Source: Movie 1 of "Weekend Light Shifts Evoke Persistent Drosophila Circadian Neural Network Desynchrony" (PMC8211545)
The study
The authors image luciferase reporters of the clock proteins PERIOD and TIMELESS for many days in cultured whole brains of adult male Drosophila, under simulated day/night cycles, shifted light schedules and constant light.

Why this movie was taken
It is the raw recording of the TIMELESS reporter line (ptim-TIM-Luc) under the unshifted control schedule. Six brain explants lie in one field. Grey-level brightness is light emitted by TIM-luciferase; there is no fluorescence excitation. Each 12 h "day" is 15 min light and 45 min dark every hour ("LD strobe"), with images taken in the dark parts; each "night" is 12 h dark. The caption gives 7 days of this schedule, then 3 days of constant darkness. Images were averaged into 45 min bins. 5× objective, 25°C. The printed clock runs from 0.04 to 10.62 days. The light schedule is not marked in the first and last frames; no scale bar is given.

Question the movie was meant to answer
How does the TIM-luciferase signal behave over days in these brains, in bright spots and in background, under simulated day/night and then constant darkness?

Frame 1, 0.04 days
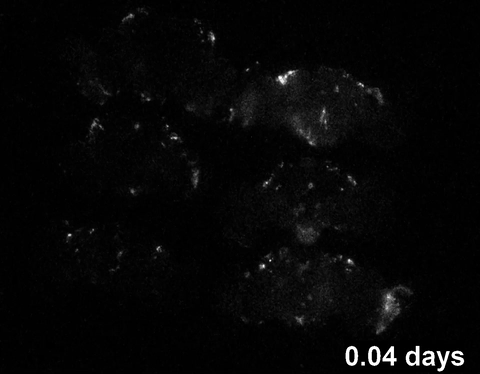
Six explanted fly brains are reporting how much TIMELESS their clock cells hold, because the reporter fuses TIM to luciferase and is driven by the *tim* promoter. In the clock known from other work, CLOCK/CYCLE switch on *per* and *tim*. PER and TIM build up in the evening and at night, enter the nucleus, shut off their own transcription and are then degraded. Light resets this loop directly: CRYPTOCHROME, activated by light, binds TIM and marks it for destruction, so many clock neurons in an isolated brain can respond without eyes. The hourly light pulses should therefore hold TIM low by day and let it rise at night; the later darkness asks whether the rhythm sustains itself and whether cells stay in step.

About an hour in, TIM-luciferase is already present. In several brains it is concentrated in roughly mirror-image clusters along the dorsal and dorsolateral margins, where dorsal and lateral clock neurons lie, though single cell types cannot be assigned here. The fainter haze probably includes glia and out-of-focus cells, and the broad patch beside the lowest right-hand brain may be remaining eye or optic-lobe tissue. Brains differ in brightness, perhaps through orientation, focus or health. One frame cannot give the phase.

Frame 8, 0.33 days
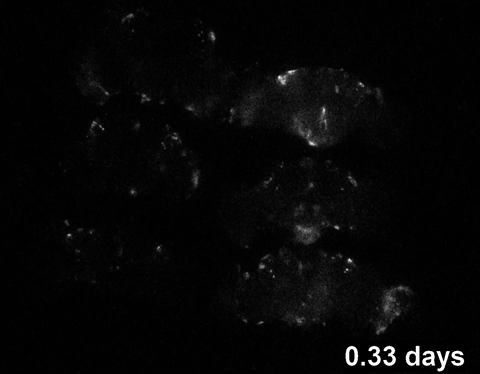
The clock cells are losing TIM unevenly: over these seven hours, many dorsal and dorsolateral clusters lose some signal without going dark. The loss is clearest in the middle right-hand brain and in the presumed optic-lobe tissue beside the lowest one, with much of it in place by 0.21 days. If this is the first simulated day, that fits light-activated CRYPTOCHROME tagging TIM for degradation faster than the cells replace it, but the light phase is unmarked.

Other sites do not follow. The ventral midline tissue of the middle brain holds or gains signal, a spot on its ventral edge brightens, and the upper right brain keeps its midline streak and ventral rim. These cells may lack CRY (some clock neurons do, from other work) or be glia with different TIM turnover. Freshly mounted explants also settle and take up luciferin, and several patches change shape, so part of this could be focus or substrate supply. Only a repeat on later days would show that it is a rhythm.

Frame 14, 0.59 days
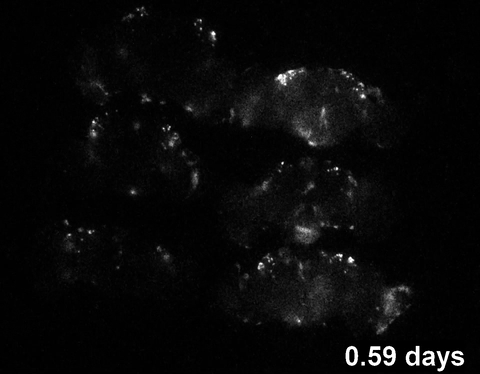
The dorsal and dorsolateral clock clusters are now building TIM back up, in all six brains and at nearly the same time. They change little until about 0.46 days, begin to rise near 0.50 and climb steeply by 0.59. New bright points, probably single clock cells or small groups, appear along both dorsal shoulders of the middle and upper right brains.

If recording began near lights-on, this turn matches the first night. With the light pulses gone, CRYPTOCHROME would stop marking TIM for destruction, and TIM made from *tim* message, which peaks around early night in other work, could accumulate with PER. Separate explants rising together suggests a shared light cue.

Other tissue rises too, but less: the lowest right brain's diffuse signal gains about half, the ventral midline of the middle brain still more slowly, and the midline streak and ventral rim of the upper right brain only about a fifth, while many clusters nearly double. Better luciferin supply should have lifted every site by a similar proportion, so this graded rise weakens that explanation without excluding a contribution. One fall and rise is still not proof of a rhythm.

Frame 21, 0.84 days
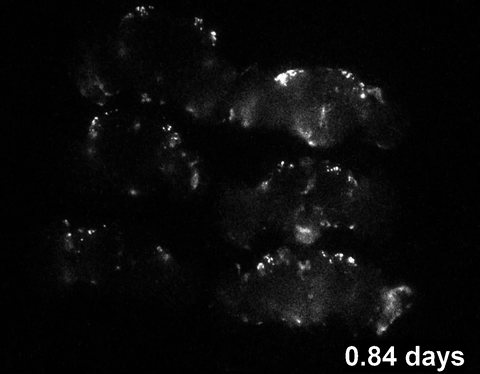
The dorsal and dorsolateral clock clusters go from a steep climb to a broad high plateau of TIM. Most gain roughly another quarter to a half until about 0.72 days and then level off, with a second point joining the left dorsal shoulder of the middle right brain and the row on its other shoulder sharpening. The brightest clusters look saturated, so a small late rise or fall there could be missed.

If this is the first night, 0.84 is about two-thirds through it, when TIM is near its peak in other work. Production and loss would then be roughly balanced, probably as PER and TIM enter the nucleus and shut down *tim* transcription; this reporter cannot show nuclear entry. In the middle and lower left brains the clusters have already slipped by about a sixth from their peak, so loss may be starting to win there.

More lateral tissue rises more gradually: the flanks of the upper right brain, the lower flank of the upper left brain and the presumed optic-lobe patch brighten across the interval and have not yet turned. Glia with a later phase could explain this, but so could explants flattening into focus.

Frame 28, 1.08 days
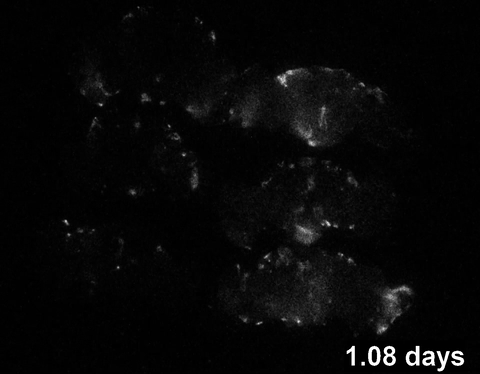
The dorsal and dorsolateral clock clusters are clearing TIM in all six brains, ending the night's plateau. The loss is clear at 0.91 to 0.97 days, by about a tenth to a third, then steepens at about 1.0, leaving only faint remnants on most dorsal shoulders by 1.08.

If lights-on falls near 1.0, the decline began in darkness, so light-activated CRYPTOCHROME cannot have started it. More likely, PER and TIM had repressed *tim* transcription, and ongoing degradation outpaced new synthesis. The steeper loss around 1.0 is where light pulses could have hastened it, but the frames cannot separate the two.

The surrounding tissue turns later and less deeply. The ventral points of the middle right brain brighten to about 1.0 day before starting to dim. The midline tissue and presumed optic-lobe patch hold until 0.91 to 1.0 and then lose roughly a quarter by 1.08, while most dorsal clusters lose half or more. Following with a delay favours a later phase or slower TIM turnover, perhaps in glia, over settling or failing luciferin supply. The clusters' second fall, about a day after the first, supports a daily rhythm, still under a light cycle.

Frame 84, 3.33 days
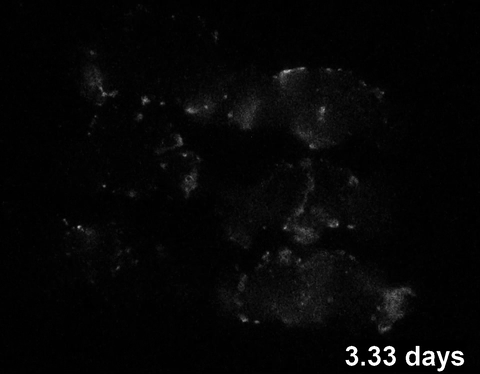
The clock cells are still cycling TIM in step on the third day. A second full cycle has come and gone: the clusters rise from about 1.53 days, peak near 1.85 and are low again by 2.25. In all six brains, the dorsal and dorsolateral clusters then stay low to about 2.5, climb by 2.69, peak near 2.84 to 2.94, and have mostly faded by 3.17. The order repeats at whole-day spacing, so mounting or luciferin uptake cannot explain it. The half-rise has moved later, from 0.58 to 1.66 and 2.68 days, and the half-fall from about 1.00 to 2.06 and 3.09, perhaps as the loop settles to the schedule. The fall is steepest between 3.03 and 3.17, when light-activated CRYPTOCHROME could be speeding TIM loss if lights-on is near 3.0.

The middle right brain's midline and ventral tissue also cycles. It stays bright at 3.03, then dims by about a third, leaving a thin midline strand. Its peak, near 2.95, comes two to three hours after that of the dorsal cells, which is consistent with a weaker, later rhythm, perhaps in glia. The diffuse signal also swings more shallowly, though scattered cluster light may contribute. Self-sustained rhythm remains untested until constant darkness.

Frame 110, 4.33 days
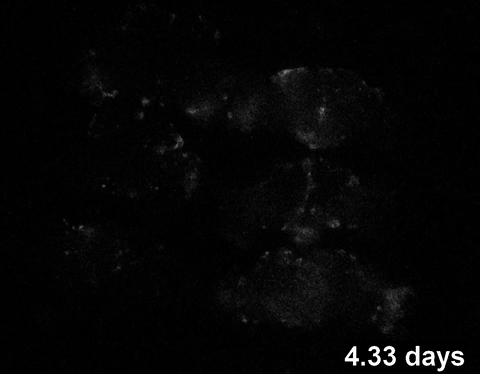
The clock cells complete another TIM cycle on the same timetable. The dorsal and dorsolateral clusters stay low through 3.50 days, rise clearly by 3.69, stand high at 3.84 to 3.94 and have largely faded by 4.12. In the middle right brain, paired points return on both dorsal shoulders, so the same small cell groups probably refill and empty together each day. Rising only after 3.5 fits release from light-driven, CRYPTOCHROME-mediated TIM loss if lights-off falls there, though the loop's own timing could contribute.

The upper right brain's midline tissue brightens with fine radiating extensions, remains bright at 4.12 when the dorsal cells have dropped, then dims. This strengthens the case for a weaker, later rhythm there, possibly in glia.

One day on, the trough is dimmer: midline and ventral tissue and the presumed optic-lobe patch have all lost signal. Such a broad loss suggests waning luciferin or explant health, or falling TIM expression, rather than cells drifting out of step, since the sharp collective peak persists.

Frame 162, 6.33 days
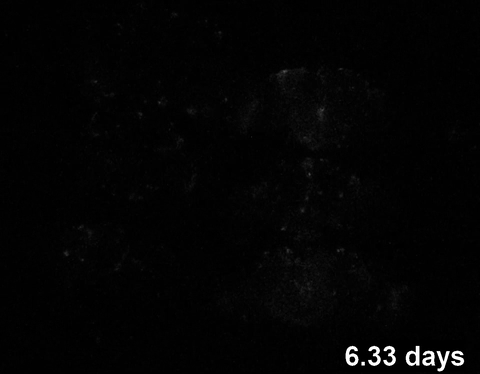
The clock cells fill and empty with TIM together twice more, while every peak now shrinks and the tissue around them keeps losing signal. One cycle rises from about 4.6 days, stands high at 4.8 to 5.0 and has mostly faded by 5.2. In the next, the dorsal and dorsolateral clusters stay low through 5.56 days, begin rising by 5.66, stand high at 5.81 to 5.91, slip slightly by 6.00 and have mostly faded by 6.17. The nearly unchanged timetable fits a loop held to 24 h, probably by light acting through CRYPTOCHROME. A lateral patch in the middle right brain follows the dorsal points in both cycles, so lateral clock neurons may share the rhythm.

The middle brain's ventral tissue refills only slightly near 4.9, scarcely at all the next night, and by 6.33 is nearly gone, so its weak rhythm is fading out. The midline strand breaks into points but still brightens to about 6.0, slightly after the dorsal cells. The cluster peaks fall by about 40% each night, yet clusters still rise well above a background that barely refills, which argues against luciferin loss alone; diffuse cells, perhaps glia, may be losing TIM expression or health. The left-hand brains peak weakly, suggesting poorer condition or focus.

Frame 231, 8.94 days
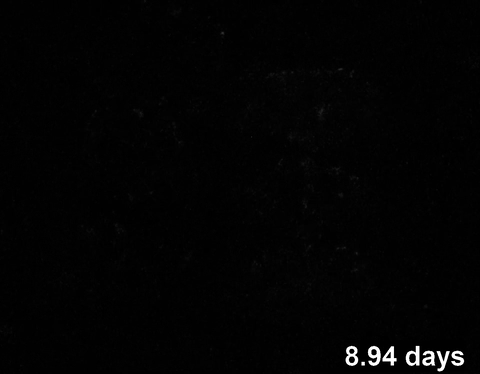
The clock cells complete one more night-timed TIM cycle, then one that has left the timetable. In the first, the dorsal clusters rise through 6.7 days and peak near 6.9. Their fall from 7.0 is less than half as steep as on earlier mornings and runs to about 7.7. This fits the caption's constant darkness beginning near 7.0: without light-activated CRYPTOCHROME, TIM would clear only by slower dark turnover. The images keep their daytime hourly spacing until about 8.5, however, so the start of darkness is not certain.

TIM is then low at the hour of its usual nightly peak. From about 7.8 days the upper right brain's dorsal row nearly triples to a peak near 8.3, and the left shoulder of the lowest right brain triples to a peak at 8.2 to 8.46. Both fade gradually to faint remnants by 8.94. This peak comes about 1.4 days after the last one, so the cells can raise and clear TIM without the daily light cue but no longer keep its phase.

Timing also looks looser: an isolated point in the upper left brain peaks by 8.1, while the right shoulder of the lowest brain peaks nearer 8.6. Most left-hand sites are weak, and the diffuse and presumed optic-lobe signals are almost gone. Damping, desynchrony, luciferin depletion and failing health may all contribute.

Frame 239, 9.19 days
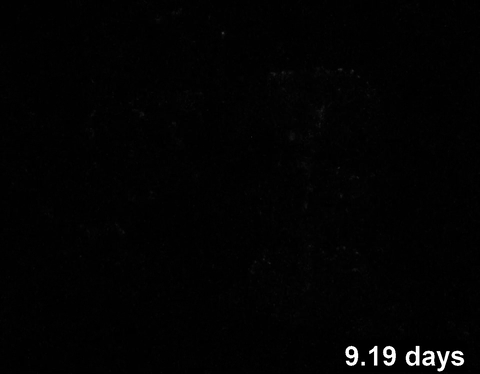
The clock cells are near the bottom of their dark rhythm, with no collective refill over these six hours, although a few sites may be turning upward. On the lowest right brain's left shoulder, a blurred remnant at 8.94 days has become three faint points by 9.19, about a third stronger, while the right shoulder keeps dimming. The upper right brain's dorsal row gains slightly and keeps its midline streak; its left end is no more than hinting at a rise. The middle right brain's dorsal points continue to dim.

In the previous cycle the climb was well under way by 8.12 days, so a strong 24 h rhythm should probably be climbing clearly by now. A longer period, damping, or loss of synchrony could each explain the delay. The opposite trends on the two shoulders of one brain favour some loss of synchrony, though at this light level they are not proof.

Luciferase needs ATP, so the remaining points, including sparse ones in both left-hand brains, suggest that some cells are still alive and holding a little TIM. The low signal alone therefore does not show that their clocks have stopped.

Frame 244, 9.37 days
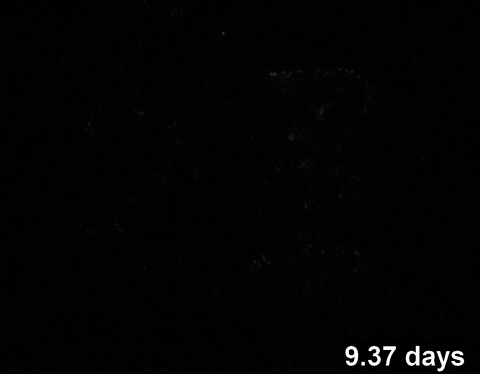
Clock cells in at least two brains are refilling with TIM, late and weakly, in the dark. The upper right brain's dorsal row strengthens from its left end by 9.31 days and is about half again as strong at 9.37 as at 9.19. The left shoulder of the lowest right brain gains about 40%, to nearly twice its 8.94 level. Transcription of *tim* has presumably escaped repression again without a light cue, as a self-sustained loop would allow.

The refill is not general. The left dorsal points of the middle right brain rise only slightly, its right ones do not, the lowest brain's right shoulder still dims, and the left-hand brains keep sparse, unsteady points. Cells that peaked together under the light schedule have therefore probably lost part of their synchrony.

The previous dark cycle was half-risen near 8.0 days, so this rise runs several hours beyond 24 h at these sites. That favours a period somewhat longer than 24 h in the explants, though damping and falling luciferin could hide an earlier start. Selective brightening in separate brains argues against a general luciferin change or a focus shift in one explant.

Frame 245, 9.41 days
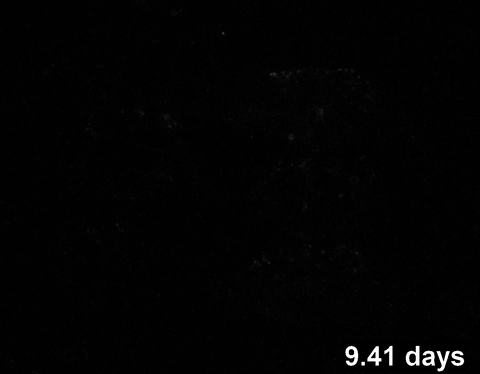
The clock cells show no clear change in TIM over this single hour. The upper right brain keeps its dorsal string of points, strongest at the left end, so the late refill suspected at 9.37 days persists into the next image and is less likely to be a one-image fluctuation. It does not visibly climb further, though, and a lasting focus shift would look the same.

The lowest right brain still holds small groups on both dorsal shoulders. Individual points there fade or sharpen slightly, as do those on the upper left brain's shoulder, but these differences are no larger than the flicker expected from so few photons.

TIM builds up over several hours in other work, so a weak, slow rise could easily be hidden in one step. The hour therefore neither confirms a longer period nor shows that the other brains have stopped cycling; a sustained climb or fall over the next several hours would be more telling.

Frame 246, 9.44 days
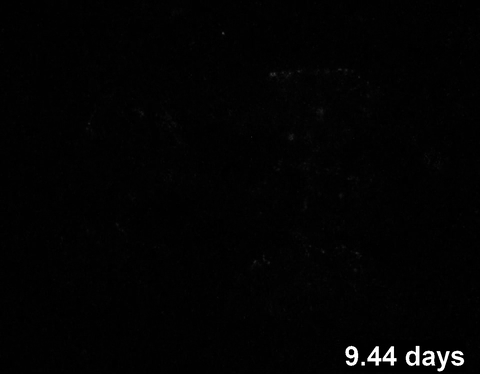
The clock cells hold their TIM levels over this interval of under an hour, with no collective rise or fall. The upper right brain keeps its dorsal string, still strongest at the left end but no brighter, so its suspected late refill has persisted without visibly climbing. In the lowest right brain, the same points persist on both dorsal shoulders. One on the right shoulder looks a little clearer, while a cluster on the upper left brain's shoulder looks fainter and more spread; both are within the flicker of so few photons.

That the same sites recur suggests real cells, still alive and making some TIM-luciferase, rather than noise. A faint haze also remains within the upper and lowest right brains, so low-level TIM may persist in diffuse tissue, perhaps glia, although scattered light could contribute. A slow rise, a low plateau or a damped rhythm would all look alike over so short a step.

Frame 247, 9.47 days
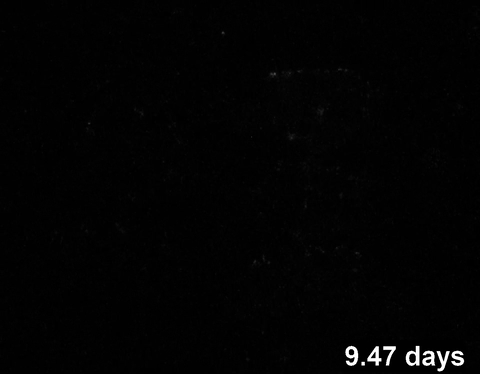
The clock cells of the upper right brain add a little more TIM, while the others show no collective change over this interval of under an hour. The left end of the dorsal string brightens by about a third, clearly standing out from the row, although the rest of the row is no brighter and perhaps slightly fainter. The lowest right brain keeps its points on both shoulders at much the same level. The point on its right shoulder that looked clearer at 9.44 days has faded back, and the upper left brain's shoulder cluster has thinned to a few specks, within the flicker of so few photons.

The refill therefore still seems to be creeping upward at one site, far more slowly than the previous dark cycle, which rose from about 7.8 to its peak near 8.3. The lowest brain's left shoulder has stopped rising, so its cells may already be at a low, damped peak, with synthesis and degradation of TIM roughly balanced. One bright image could still be a fluctuation; the left end needs to stay bright for the rise to count.

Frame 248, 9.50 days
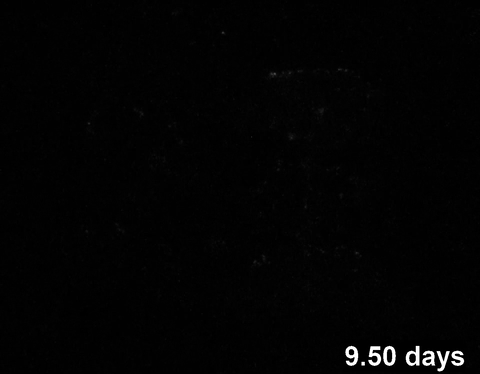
The clock cells hold TIM at much the same low level for another interval of under an hour, with neither a collective refill nor a clearance. The upper right brain keeps its dorsal string, and the left end holds the extra brightness it gained at 9.47 days, so that gain was not a one-image fluctuation. The two points below the row persist. In the lowest right brain the same small groups remain on both shoulders; one point in the left group fades while its neighbours hold, which is within the flicker of so few photons.

A short climb followed by a level stretch fits cells nearing a low, damped peak. If this is the peak, it falls roughly 25 to 30 h after the one near 8.3 to 8.46, so a period slightly longer than 24 h is possible, but neither peak is sharp enough to measure it. A lasting focus shift cannot be wholly excluded until these cells fall, though the lowest brain's left shoulder rose over the same hours.

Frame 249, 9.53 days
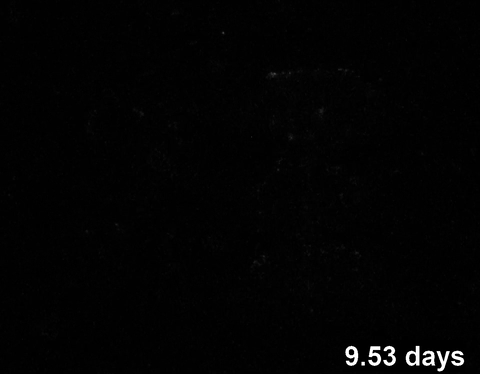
The clock cells keep TIM near the same low level over this interval of under an hour, with no collective rise or fall. In the upper right brain, the brightened left end of the dorsal string and the two points below it hold. Some of the fainter points along the rest of the row weaken slightly, but no more than the flicker seen between earlier images, so this is not yet the fall that would confirm a damped peak.

Faint signal persists on both shoulders of the lowest right brain, at scattered sites in the middle one and at a few sites in the left-hand brains. TIM-luciferase therefore remains in several explants, although most of these sites are too dim to show whether their cells are still cycling or are in step. The upper right brain has now held its level for about an hour and a half since the step up at 9.47 days, consistent with a low peak in which synthesis and loss of TIM are nearly balanced; a slow further rise remains possible.

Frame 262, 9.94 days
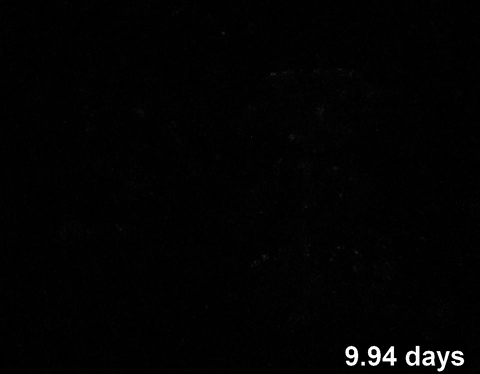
The clock cells of the upper right brain are clearing TIM again, slowly and in the dark. The left end of their dorsal string holds to about 9.59 days, drops by about a quarter by 9.66, pauses until 9.81 and then falls again at 9.84 to 9.87, ending at less than half its peak. The whole left part of the row halves, and the lower two points lose about 40%, so the decline is not confined to the dorsal row. The middle right brain's left dorsal points, at their clearest at 9.53, also fade.

With no light to activate CRYPTOCHROME, the likeliest cause is self-repression of *tim* with continuing TIM turnover. A rise from 9.2, a peak near 9.5 and a fall by 9.9 make a second, weaker dark cycle, about 1.2 days after the peak near 8.3.

The lowest right brain shows no comparable fall: after a small early dip its left shoulder holds, and its right shoulder, which had no clear peak, stays level. Looser synchrony between explants could explain this, though focus drift or failing luciferin supply could also dim the upper brain.

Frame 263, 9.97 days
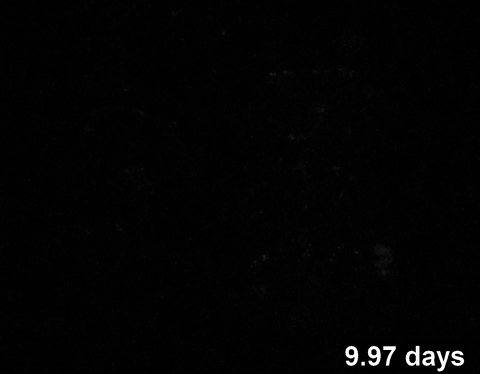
The clock cells barely change TIM over this interval of under an hour. The upper right brain's dorsal string stays thin after its decline, with its left end still visible, so the loss since about 9.6 days is lasting, which supports slow TIM clearance in the dark. The lowest right brain's shoulder points stay about as they were.

A smooth, broad patch of light appears within one image beside the dorsal flank of the lowest right brain. It does not lie on the presumed optic-lobe tissue, which stays at its previous faint level. TIM built up over hours in earlier cycles, and a smaller patch of this kind flashed outside the tissue at 9.25 days, so this is most likely an imaging or compression effect rather than new TIM or a burst of luciferin entry.

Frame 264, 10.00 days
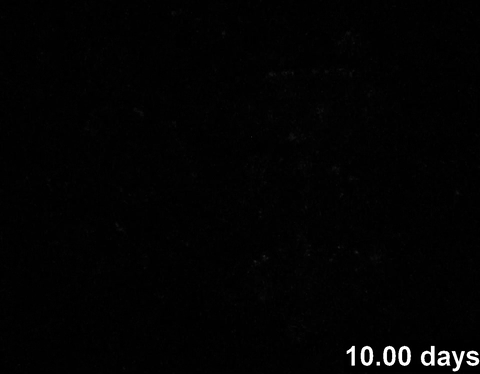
The clock cells show no collective change in TIM over this interval of under an hour, and the patch of light beside the lowest right brain is already almost gone. TIM took hours to build up and clear in earlier cycles, so a patch that comes and goes within two images is an imaging or compression effect, not a response of the tissue.

The lowest right brain keeps its points on both shoulders, so TIM-luciferase persists there. The upper right brain still has a thin dorsal string, with its left end and the two lower points visible, all if anything slightly fainter than before. That direction fits continuing slow TIM clearance in the dark, though the step is within flicker. Sparse points in the left-hand brains suggest some cells are still alive, without showing whether they cycle.

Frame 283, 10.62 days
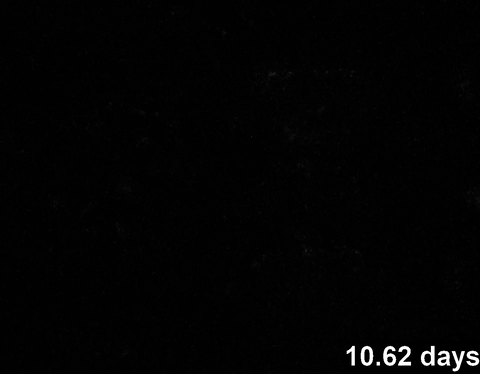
The clock cells fall to scattered, low TIM by 10.62 days, with no visible collective refill. A third dark peak would be due between about 10.3, if the cycle is 24 h from the peaks near 8.3, and 10.7, if it follows the upper right brain's longer spacing. Its dorsal string instead keeps fading to about 10.2 and then stays flat and faint, and the other right-hand brains do not rise. The lowest right brain's left shoulder, which had held to 10.0, loses half its signal by 10.5, and its right shoulder and the middle brain's right shoulder points weaken too.

The string's left end looks brighter at 10.62, but within a speckled patch. Similar patches come and go, some outside the brains, so this is probably imaging noise rather than new TIM.

The dark rhythm has therefore faded below what this signal can show: after peaks near 8.3 and 9.5 days, no third is evident. Weaker loops without light, cells drifting out of step, luciferin depletion and failing health could all contribute. The persisting points suggest that some cells still survive.

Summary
In the fly clock, CLOCK/CYCLE drive *tim* and *per*, PER and TIM later repress them, and light clears TIM through CRYPTOCHROME (all known from other work). Here, dorsal and dorsolateral clock clusters in all six brains lost TIM unevenly to 0.33 days, refilled together from about 0.50, held a plateau to about 0.9, and had mostly emptied by 1.08. They repeated this on each of seven nights, to the peak near 6.9 days, probably held in step by the light schedule. The half-rise moved later, from 0.58 to 1.66 and then only slightly, to 6.72 days, so the cells settled about three hours later against the clock. Peaks stayed nearly level for three nights, though saturation may hide some loss, then shrank by roughly 30 to 50% a night as diffuse tissue dimmed. From 7.0 TIM cleared less than half as steeply as before, fitting the start of constant darkness. The cells then made two weaker, displaced cycles, with peaks near 8.3 and 9.5 days in the upper right brain and near 8.4 and 9.4 on one shoulder of the lowest right brain. No third was visible by 10.62, nor in the fading images that follow.

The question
The movie answers this partly. Under day/night, the answer for bright spots is clear: clock clusters gain TIM each simulated night and lose it around the following morning, with amplitude falling after the third night. Background tissue swings with them but more shallowly, peaking two to three hours later along the midline and in diffuse tissue, and fades into noise; scattered cluster light may contribute. In darkness, bright spots complete a clear cycle (low near 7.7, high 8.1–8.6, faint by 8.94) and, in at least two brains, a second, smaller one (9.2–9.9), so light is not needed for every rise and fall. The peaks are roughly 25 to 30 h apart but too broad and weak to give a period, and sites disagree, as if drifting out of step. Later frames are too dim to separate damping, desynchrony, luciferin loss and poor health. The start of darkness is inferred: image spacing, about hourly by day and 45 min by night, stays hourly by day until about 8.5, and runs about three hours late on days 2 to 4, a step the TIM rhythm does not follow.

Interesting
1. Midline and ventral tissue of two right-hand brains stayed bright after dorsal cells fell (3.03, 4.06 days). Glia or CRY-lacking cells might clear TIM later; CRY-negative clock neurons exist among the dorsal groups (PMC9100938). Confidence is low to moderate, since the middle brain's ventral rhythm faded by 6.33. Test: glia-restricted TIM reporters, with and without CRY.

2. The dark-cycle peaks near 8.4 and 9.5 days lie almost half a day from the light-schedule timetable. In the companion PER-reporter control, PER peaks near 0.4 of each clock day, and still does at about 8.4 and 9.4 once the images reach constant darkness. Light may therefore clip TIM each morning, and without it TIM may rise and fall nearer PER's phase. That is a guess across different brains and clocks; a phase shift at release is the alternative. Test: mark the light transitions and record both reporters in matched brains.

3. Nightly peaks shrank steadily from the fourth night, while light still held their timing. Cells may make less TIM, the surrounding tissue may be ailing, or luciferin may be running out. The decline is certain, its cause is not. Test: replenish luciferin mid-recording and image a constitutive luciferase alongside.

